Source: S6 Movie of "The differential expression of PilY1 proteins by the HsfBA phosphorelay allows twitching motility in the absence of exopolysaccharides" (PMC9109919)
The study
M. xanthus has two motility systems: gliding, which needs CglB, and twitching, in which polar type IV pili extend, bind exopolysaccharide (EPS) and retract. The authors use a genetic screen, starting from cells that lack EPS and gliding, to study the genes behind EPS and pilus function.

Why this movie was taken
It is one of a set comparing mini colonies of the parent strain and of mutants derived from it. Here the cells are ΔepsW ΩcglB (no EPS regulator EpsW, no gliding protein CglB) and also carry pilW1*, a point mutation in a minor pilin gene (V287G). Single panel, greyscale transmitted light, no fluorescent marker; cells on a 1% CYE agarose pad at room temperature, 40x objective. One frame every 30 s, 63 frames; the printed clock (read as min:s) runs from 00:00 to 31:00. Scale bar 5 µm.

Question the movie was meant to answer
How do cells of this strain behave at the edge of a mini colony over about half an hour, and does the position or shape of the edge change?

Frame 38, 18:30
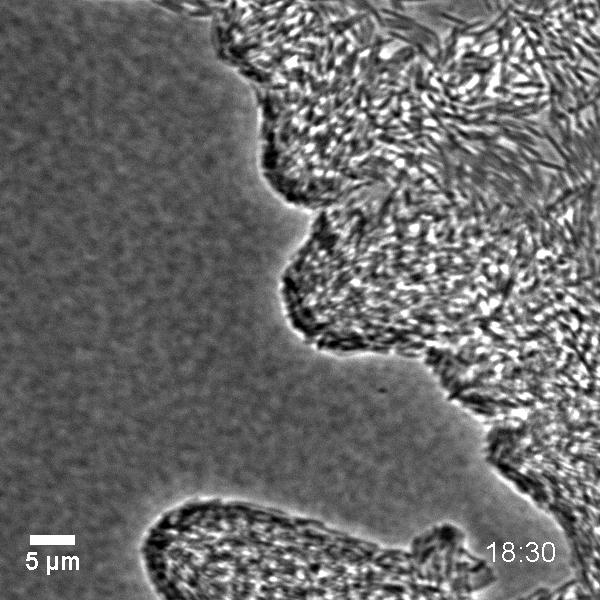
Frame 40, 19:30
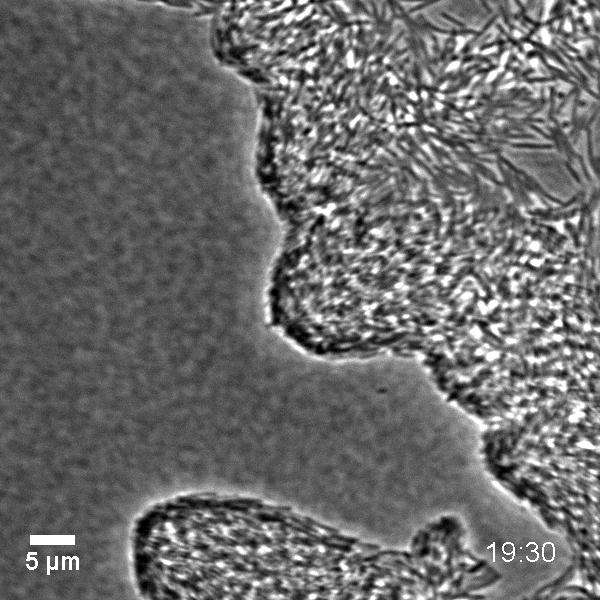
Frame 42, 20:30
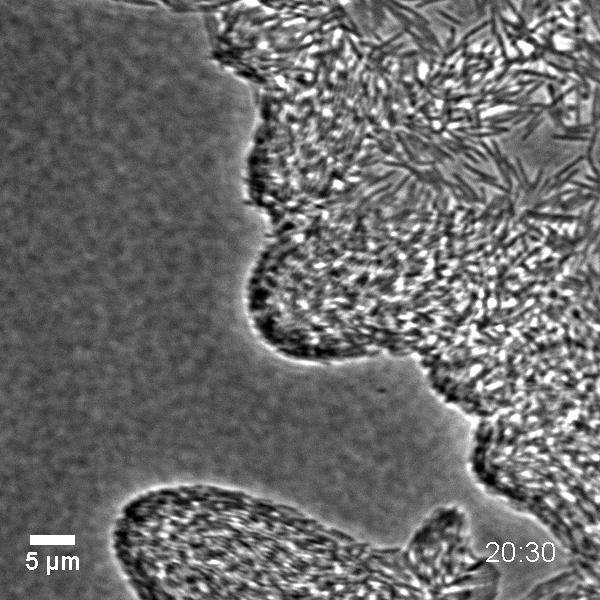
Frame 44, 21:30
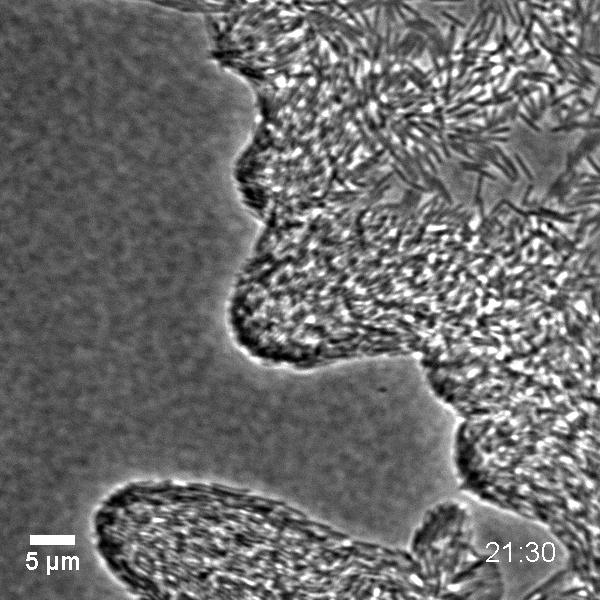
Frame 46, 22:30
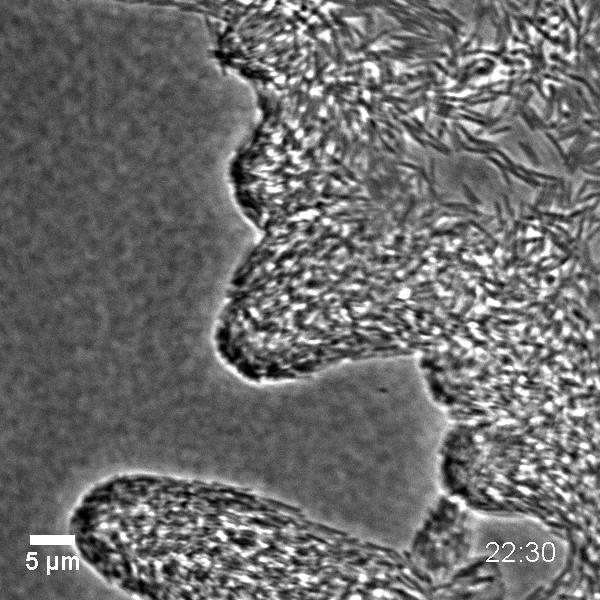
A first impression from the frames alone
The interior thins to a sparse layer, then repeatedly fills and empties with side-by-side rafts and fans. Frames: a dense textured mass becomes a low-contrast layer of single rods with bare gaps. A fan fills the gap at 23:30 and is gone by 24:30, a raft splits it at 26:00 and is mostly gone by 27:00, and a sheet returns at 29:00-31:00. Turnover within 30-60 s is far faster than growth, and the two-way filling is not simple drainage toward the front. Inference: cells may reverse, or rafts may pull themselves in and out by pilus contacts. A liquid film that advances and retreats is the main rival.

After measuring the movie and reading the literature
Thin layer behind twitching front opens and refills
Behind the advancing lobes of a twitching bacterial colony the layer thins to one cell deep with truly bare holes; one hole was covered by a sheet of cells and uncovered again within about a minute, while the hole beside it mostly just widened.

Tests against the claim come first. Only 1 of 2 gaps measured in this movie fills and empties; by a strict rule it does so once, and not at the loosest of three thresholds. On a blind grid, 1 of 16 interior windows makes a full cycle. The two gaps also tend to change together (correlation 0.31-0.49, p 0.21 to 0.03), which removes my main argument against a shared liquid film. Reversals, raft withdrawal and film movement could not be tested at 30 s per frame.

What is seen is still real. As the lobes move out, the piled-up layer behind the upper lobe thins to a sheet of single rods. The holes in it are bare: grey level 87-88, open agar 87, rafts 68. In the left gap a fan of cells covers nearly everything at 23:30 and is gone by 24:00, a raft divides the gap at 25:00-26:00, and a V-edged sheet grows in after 28:30. Gains and losses there nearly cancel. The right gap mostly widens, and about a quarter of its box is never covered after frame 50. The first reader's events therefore exist, with the fan ending half a minute earlier than stated, but 'repeatedly' applies to one gap.

Of five other movies, two thin into sheets with holes, hsfB* and pilY1.1*. Only pilY1.1* shows clear cycles, in 8-11 of 76-78 windows; hsfB* has 0 of 25, hsfA* 0 of 47-49 and the parent 0 of 12. The parent and the pilus-less strain never open gaps, so they say nothing on what moves cells across one.

The likeliest cause is drainage into the lobes plus groups of twitching cells crossing the bare areas. Pilus power is an inference from strain genetics and whole-colony spreading. A film may help; in pilY1.1* a small group of rods appears to stay put while sheets around it move, which argues against a film carrying everything, but this is by eye.

The paper reports restored motility and colony sizes, not the interior. The nearest paper opened already describes holes and fluctuating layers in M. xanthus, with gliding cells. What remains is a modest new setting, without a shown mechanism.

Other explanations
1. Liquid film advancing and retreating. My first argument against it, that neighbouring gaps behave independently, did not hold up: frame-to-frame changes of the left and right gaps correlate at 0.31, 0.49 and 0.45 at three thresholds (p 0.21, 0.03, 0.06). A shared film, or a shared mask effect or a shared contrast change, could give this. Rounded holes with rods lying along the edge and halos also fit capillary forces. Against a film carrying all cells: in S5 one small upright group of rods keeps its place in a hole over about frames 50-60 while sheets around it move (by eye), and in S6 part of the right gap stays uncovered. About 25% as an important contributor or the main cause.
2. Out-of-focus layers or contrast. Gap and open agar match (88 and 87), dense control 0% bare and agar control 97-100% bare late in the movie. About 3%.
3. Growth: cannot change 0.4 of a 7 um box in 30 s.
4. One-way drainage: fits the right gap and hsfB*, where opening dominates (upper box +0.35/-0.17, middle +0.28/-0.11); fails for the left gap and pilY1.1*.
5. Reversals, or opening at -1/2 orientation defects: not measured.

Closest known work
Nearest: PMC11754464 (opened, passages). Same: M. xanthus layers thin and thicken; -1/2 defects give net outflow and favour holes in the monolayer; polarity changes drive strong local flow fluctuations. Differs: ascribed to gliding cells in a dense layer. What is left as new: similar-looking holes and cover changes behind a moving front in gliding-minus, low-EPS twitching suppressors, with no new mechanism shown.
PMC4928896 (opened, passages): pilus-driven spreading needs close neighbours and isolated cells do not translocate; no holes in the passages read.
PMC7668184 (opened, passages): twitching in coordinated groups, pole switching at reversal; no gap dynamics in the passages read.
Seen only as abstract openings: PMC3016331 (EPS-independent pilus motility in methylcellulose), PMC5253354 (P. aeruginosa trail networks), PMC2230681 (swarming simulations).

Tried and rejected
Texture-only bare mask: called smooth rafts bare; replaced by texture plus grey level, still wrong at frames 47 and 61. Block matching: 7% of blocks usable; speeds and direction coherence (0.45-1.00 from 3-9 blocks) not used. Isolated-rod test: worked in pilA (0.7 px, 9% lost) but lost 60-63% in motile strains and included edge pieces; decides nothing. Independence of the two gaps: came out against my reading. Strict cycle count: narrowed the claim to one cycle in one gap, absent at one of three thresholds, and 0 of 25 windows in hsfB*. The pilY1.1* boxes first measured changed slowly, median 0.015-0.028 per frame against 0.104 in the S6 left gap; those boxes were larger, which hides local changes, so equal windows were then used.

